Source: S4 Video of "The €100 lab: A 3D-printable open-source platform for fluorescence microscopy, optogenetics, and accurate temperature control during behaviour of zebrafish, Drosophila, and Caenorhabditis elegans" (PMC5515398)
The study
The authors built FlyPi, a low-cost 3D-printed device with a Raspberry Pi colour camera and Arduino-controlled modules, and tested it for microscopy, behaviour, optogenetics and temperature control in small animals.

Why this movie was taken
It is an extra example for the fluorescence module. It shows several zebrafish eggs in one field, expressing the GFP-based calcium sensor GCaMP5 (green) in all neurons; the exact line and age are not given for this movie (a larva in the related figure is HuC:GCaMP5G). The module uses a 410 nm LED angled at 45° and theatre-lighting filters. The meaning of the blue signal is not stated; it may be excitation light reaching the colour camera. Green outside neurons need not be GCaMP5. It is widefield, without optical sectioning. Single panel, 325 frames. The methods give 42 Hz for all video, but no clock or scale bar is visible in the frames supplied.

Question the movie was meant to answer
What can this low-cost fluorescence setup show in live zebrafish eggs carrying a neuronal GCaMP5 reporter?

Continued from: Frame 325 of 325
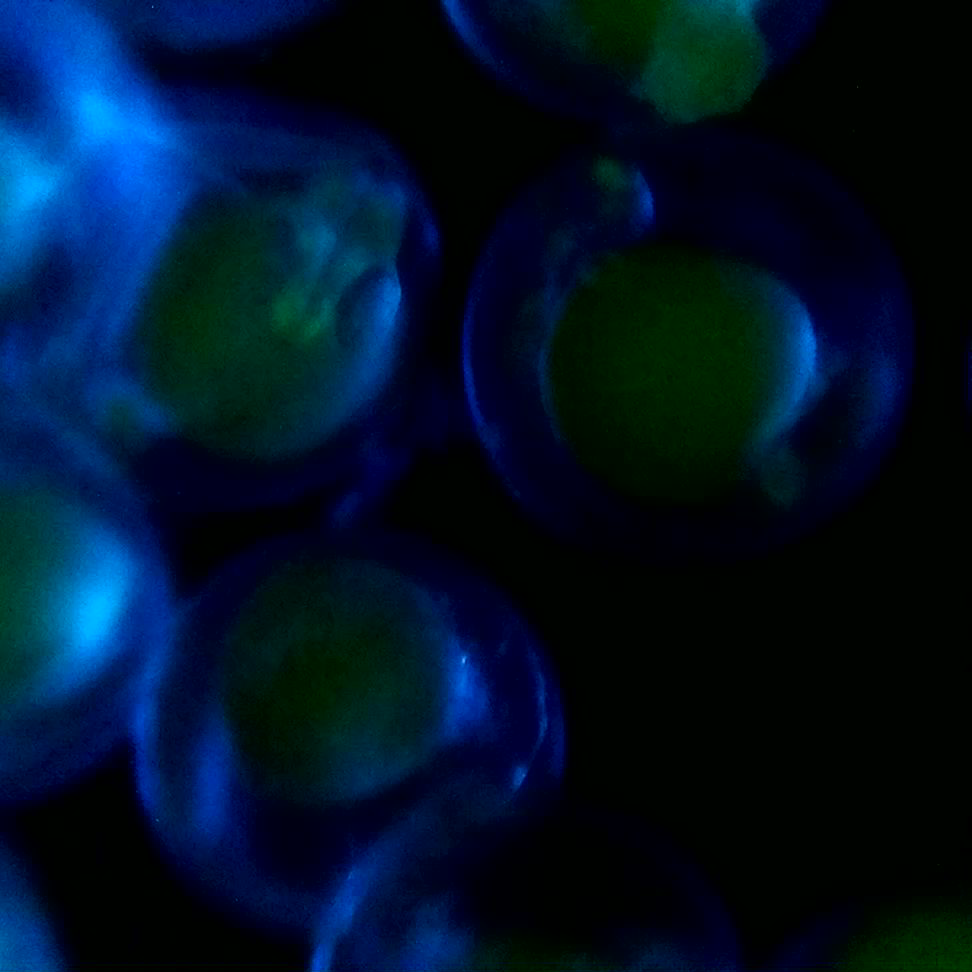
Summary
Zebrafish embryos, probably about a day old, move inside their chorions by rapid body bends. At this age, spinal circuits are known to fire spontaneously and drive trunk muscle, and paired left-right coils appear at around 24 hours (PMC8492062). The surrounding fluid lets body and soft yolk turn together. The 325 frames span about 7.7 seconds if 42 Hz applies.

The first embryo bends at about 0.2-0.4 seconds, holds, then at 0.6-1.05 seconds swings past its resting posture and returns to it. It rests until 6.5 seconds, when it repeats the first bend and stays bent, unwinding slowly, to the end. The second moves at 1.1-1.7 and 4.0-4.6 seconds, reaching nearly the same posture each time. The third, at the lower border, swings tissue over its yolk at 1.5 and 3.9 seconds, letting it drift back slowly each time, and rolls further from 5.8 seconds. The central lower embryo makes a large turn at 2.9-3.6 seconds and a smaller, largely reversible coil at 5.1-5.6 seconds. The mostly hidden fifth embryo moves near 3.6-3.9 seconds, one at the upper border near 2.6 and 5.1 seconds, one at the lower corner at 6.6-7.0 seconds, and the edge embryo is mid-movement when the movie ends. Reporter-channel patches persist over likely head tissue, but their changes accompany turning, giving no convincing calcium transient.

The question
Partly. The setup shows live embryos in several eggs at once, resolving yolk, chorion, some head tissue and movements lasting fractions of a second. It also shows probable GCaMP5-labelled neuron clusters: the first embryo's paired spots (frames 24, 53, 151 and 325) and the second's compact patch (53, 219 and 325). Frames 47-73, 122-151 and 274-290 show movement best. Neuronal activity is not demonstrated. The paired spots stay within about 2 percent during rest and change in both signals when the head turns, by the same course in two separate coils. The yolk probably autofluoresces: it also glows strongly in the same study's movie of a larva with GFP in the heart. GCaMP fluorescence is nearly independent of calcium under 405 nm light (PMC6401057), so 410 nm is a poor choice for seeing activity. Without unlabelled siblings, even the labelling remains probable rather than proven.

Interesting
Touching embryos mostly move at different times, and some rest while neighbours coil. Twice, embryos in eggs that do not touch start within about a frame of each other (near frames 216 and 276), but with this many events that is expected by chance. This suggests independent spinal rhythms; I am moderately confident, since few events were captured. Contact could still matter: group-reared embryos have been reported to coil more often than separated ones, perhaps because one embryo's movement stimulates others (PMC11415484). Longer recordings of touching and separated eggs would test it. Varying illumination would also show whether the excitation light alters coiling.

The first embryo follows nearly the same path in two coils more than six seconds apart, yet the first ends with a fast swing past rest and the second with a long hold. This could be a double coil and a single coil from one circuit caught near the age of transition; I am moderately confident of the repeated path, less of the cause. Longer recordings of one embryo with the trunk in view would test it.

The second embryo's rounded end does not return to its starting place: by frames 219 and 325 it lies farther over the yolk side than in frame 1. Repeated coils may reposition the body and stir the chorion fluid. The shift is clear, its cause uncertain; slow straightening is possible. Tracking body and added particles, with and without muscle paralysis, would separate these.

The first embryo's paired spots keep their arrangement through repeated turns, suggesting a bilateral neuron group, perhaps forebrain or olfactory. I am moderately confident they are paired structures, but not of their identity. Confocal imaging with regional markers and unlabelled siblings would test this; near-488 nm excitation during paralysis would test for calcium activity.

